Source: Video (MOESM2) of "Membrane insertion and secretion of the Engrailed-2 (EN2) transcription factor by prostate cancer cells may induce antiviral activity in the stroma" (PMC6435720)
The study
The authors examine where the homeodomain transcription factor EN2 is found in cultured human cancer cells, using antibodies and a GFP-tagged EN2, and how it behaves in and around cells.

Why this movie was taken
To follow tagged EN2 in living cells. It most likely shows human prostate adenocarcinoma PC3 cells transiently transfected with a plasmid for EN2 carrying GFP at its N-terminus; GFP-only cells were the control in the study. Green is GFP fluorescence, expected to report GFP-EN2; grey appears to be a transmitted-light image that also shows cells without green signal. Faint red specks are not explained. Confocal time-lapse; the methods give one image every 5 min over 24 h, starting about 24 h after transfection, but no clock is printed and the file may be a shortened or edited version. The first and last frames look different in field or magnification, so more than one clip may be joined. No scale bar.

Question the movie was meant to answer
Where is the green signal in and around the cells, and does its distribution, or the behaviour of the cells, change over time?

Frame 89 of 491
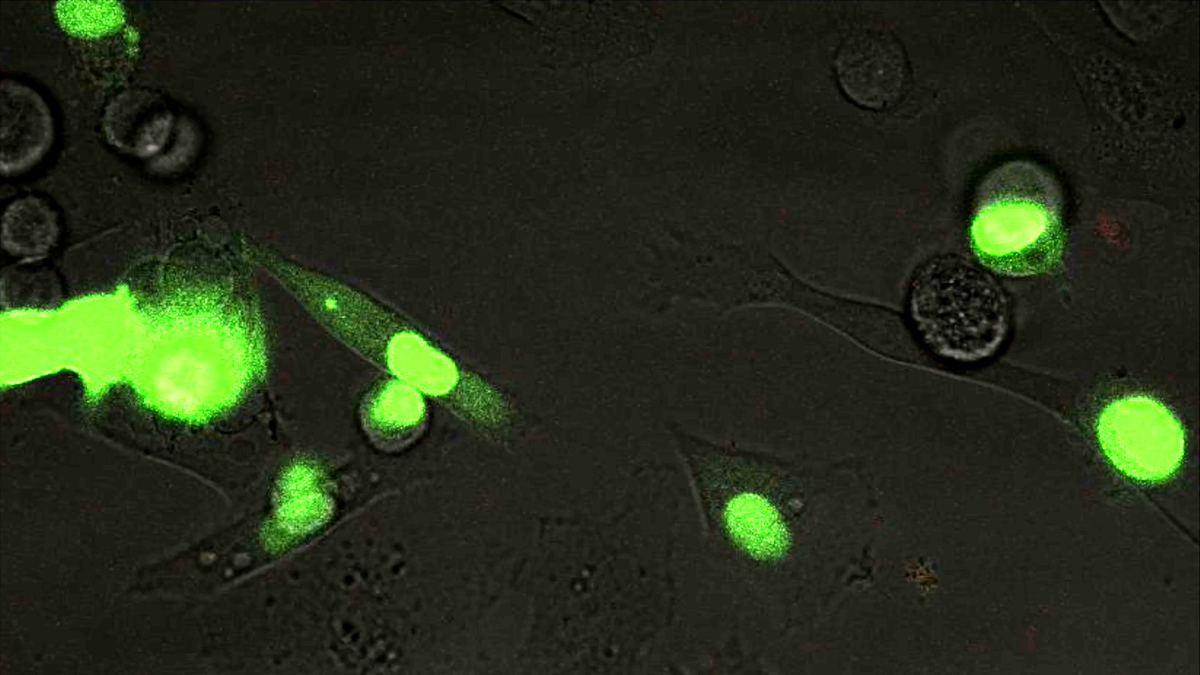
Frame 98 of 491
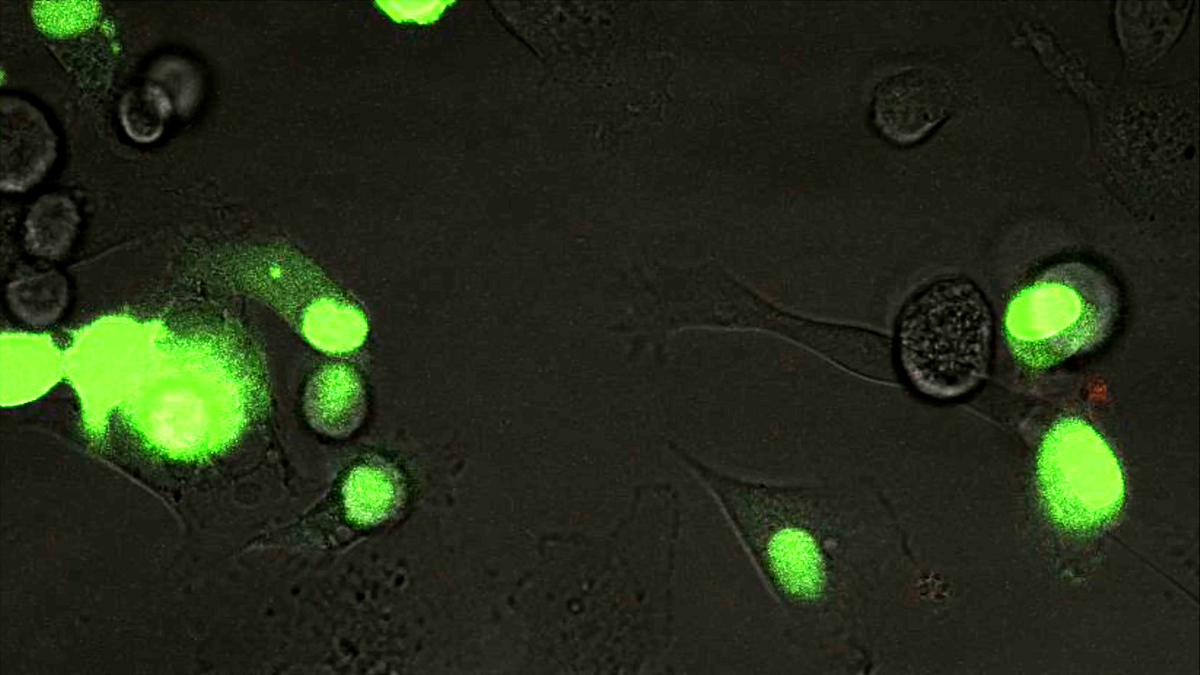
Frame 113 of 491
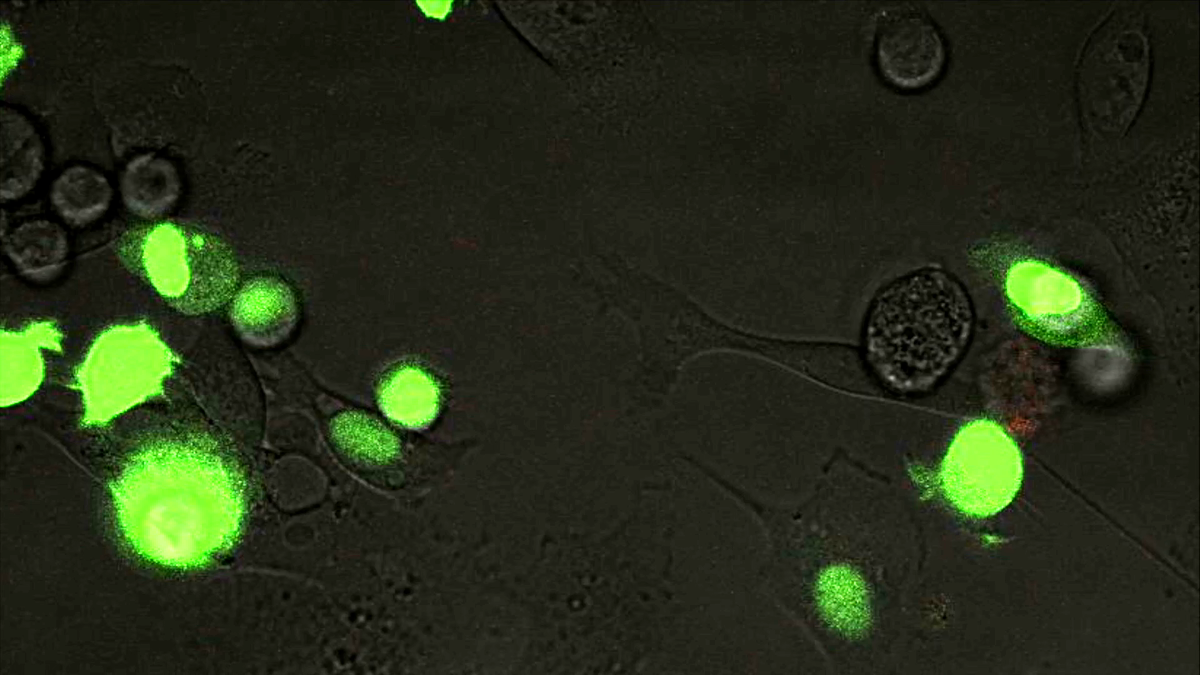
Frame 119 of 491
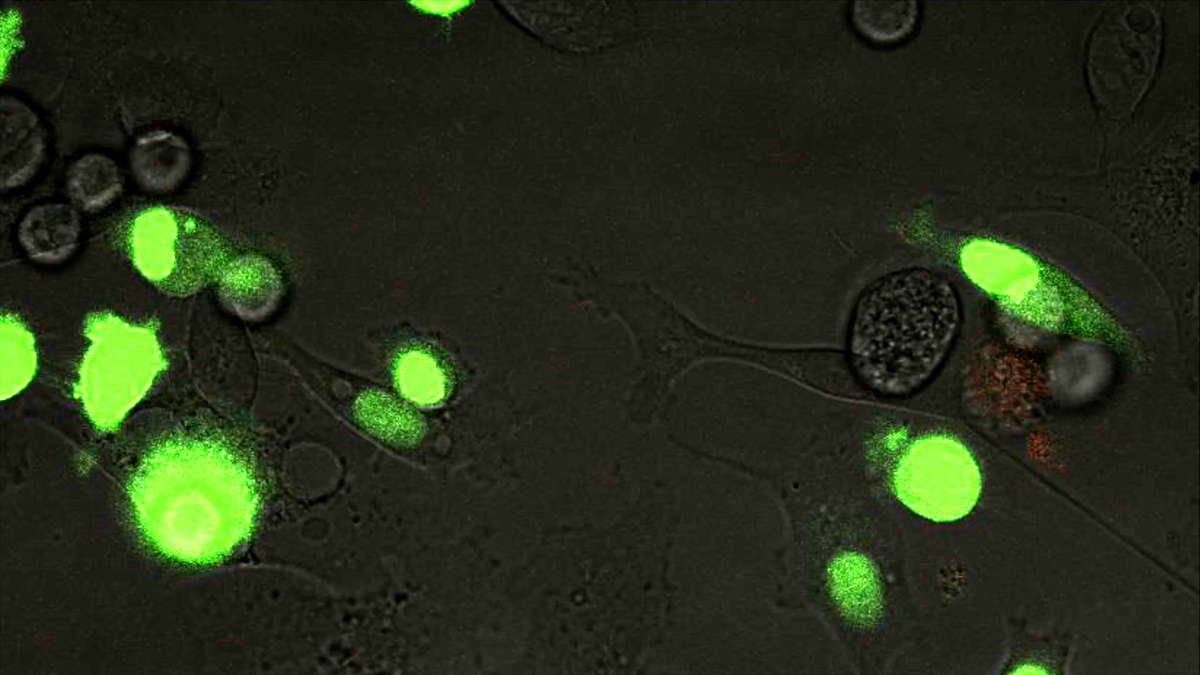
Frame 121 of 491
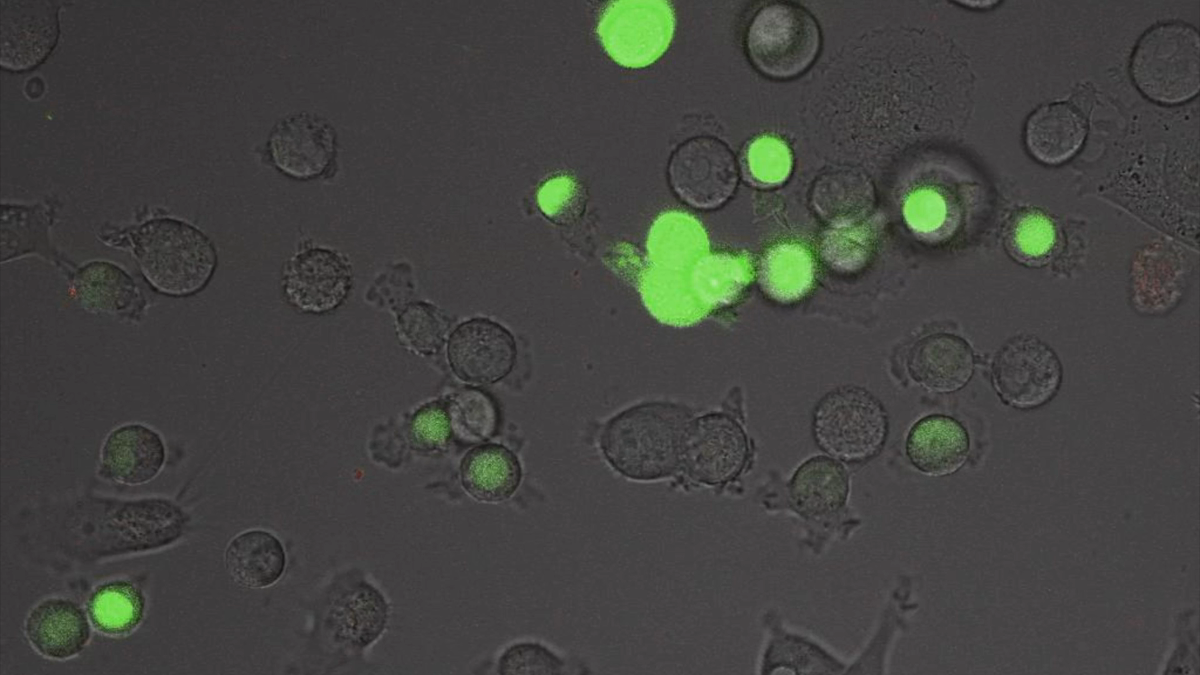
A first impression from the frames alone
GFP-EN2 spreads through a rounded cell and then vanishes within one image step, leaving an intact-looking sphere. Seen: an off-centre domain broadens until it nearly fills the cell (about 70-84). By 89 a smooth, pale sphere sits beside the bright neighbour, and it does not regain signal by 119. Established: nuclear-envelope breakdown or rupture releases nuclear protein, and plasma-membrane rupture can release soluble protein quickly. Inference: two-step loss of compartments during lytic death would supply extracellular EN2 without classical or unconventional secretion. Replacement or defocus of the cell is still possible.

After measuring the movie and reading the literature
Green signal leaves a round cell: focus or rupture?
One round cancer cell glowing with tagged EN2 loses about four fifths of its glow between two images, but another round cell in the same file fades similarly while going out of focus and then appears to glow again, so the loss cannot be taken as the cell bursting.

What cannot be tested comes first. Deciding between rupture and movement needs an impermeant dye or a z-stack, and the file has neither. The report concerns one event in one cell.

A round cell carrying tagged EN2 sits against a bright spindle-shaped neighbour. The first reader saw its green domain spread, then vanish, and proposed nuclear leakage followed by bursting. Much of this is in the pixels. Each true image is held for three file frames, so the loss is one step, between frames 85 and 86. Signal in a clear part of the sphere falls 82% above background while a separate nucleus is stable. A faint residue stays through frame 99. The earlier spread is measurable too: total signal is roughly constant while its unevenness drops, though saturation weakens this and the result is a central blob, not a full cell. The claim of no recovery by 119 is not supported, because the spindle cell covers the sphere and two round bodies later emerge.

Is it rupture? In the same step the sphere's dark rim widens from 6.8 to 11 px, while an unlabelled round neighbour and static debris are unchanged. Something optical happened to this cell alone, as if its height changed. The second clip has one informative cell: its domain turns diffuse as its rim widens, 76% of its green goes in one step with the outline still clean, it blurs, and the round cell at that spot later regains a polar green domain. Its identity through the blur is inferred. A second cell pales and returns.

Several results go against the focus reading. Rim width did not change during that 76% drop, so it is no ruler for height. The clip 2 cell is dimmer and faded gradually first. In our cell the spread occurred without rim widening, so it may be real redistribution or a turned nucleus. A hazy dome grows on the sphere, which could be a necrotic balloon or a neighbour's lamella. I put vertical movement at about 50%, rupture at 30%, substitution at 12% and the rest at 8%.

The paper does not discuss the event. Figure 4B shows this field earlier but points to a dot in the spindle cell; Figure 7 draws only vesicle secretion, and no viability control is described. Loss of GFP from dying cells is known. What remains is a caution: a one-step green loss in a rounded cell of this video is not, by itself, evidence of release.

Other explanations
1. Membrane rupture with loss of soluble GFP-EN2, perhaps after nuclear leakage (about 30%). FOR: -82% in one step, separate nucleus stable, near-constant total during the spread without rim change; a hazy dome enlarges on the sphere around the step, as balloons do in dying cells. AGAINST: no dye; the rim becomes wider and darker, whereas a cell emptied of protein would be expected to look paler (inference); similar one-step fade that appears reversible in 1 other cell; the haze begins before the loss and may be a thin lamella, since broad lamellae lie there at 105-117. No green cloud seen, but dilution could hide one.
2. A different, weakly labelled round cell replaced it (about 12%). FOR: position shifts about 80 px in that step. AGAINST: similar size, same contact with the spindle cell, and no other green cell nearby as the original.
3. Mitotic envelope breakdown followed by some other loss (about 5%). FOR: rounded cell, spread at constant total. AGAINST: no chromosome figure, no division.
4. Bleaching, gain, global focus or splice (under 3%): one nucleus, one unlabelled neighbour and debris are stable; the splice is at 120/121.

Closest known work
Nearest opened: PMC6294780 (passages read), single-cell imaging of pyroptosis in macrophages; balloon-like protrusions accompany loss of membrane integrity. Same: smooth sphere, possible balloon. Differs: death proven by Sytox; other cell type; no EN2.
PMC10987646 (passages read): membrane balloons then NINJ1-dependent rupture and protein release in ferroptosis. Same kind of mechanism; differs in trigger and proof.
PMC6100089 (passages read): GFP loss at the endpoint of cell death is mainly leakage, loss and degradation through the perforated membrane; population assay in A549 cells.
PMC6780828 (passages read): EN2 secretion and function in prostate cells; the passages returned show no lytic-release test.
PMC4366559, PMC4440920 (abstracts only): Engrailed transfer between cells.
What would be left as new: only the application to GFP-EN2 in PC3, from 1 unproven event. The literature search covered titles and abstracts only.

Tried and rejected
Automatic circle finding locked onto other dark rims and the frame border. A track-end screen flagged the event (frame 84) but returned 10 ends in clip 1 and 86 in clip 2, too many linking errors to give a rate. All distinct clip 2 images were viewed as contact sheets; small or saturated cells could hide a rupture. Two round labelled cells at the left of clip 1 keep green domains through 63-108. First rim fits had unstable centres; repeated with other arcs, and the fits are still rough to several pixels. Using rim width as a calibrated measure of height was dropped because it failed at 245-248. Bleaching, gain, global focus and splicing rejected.

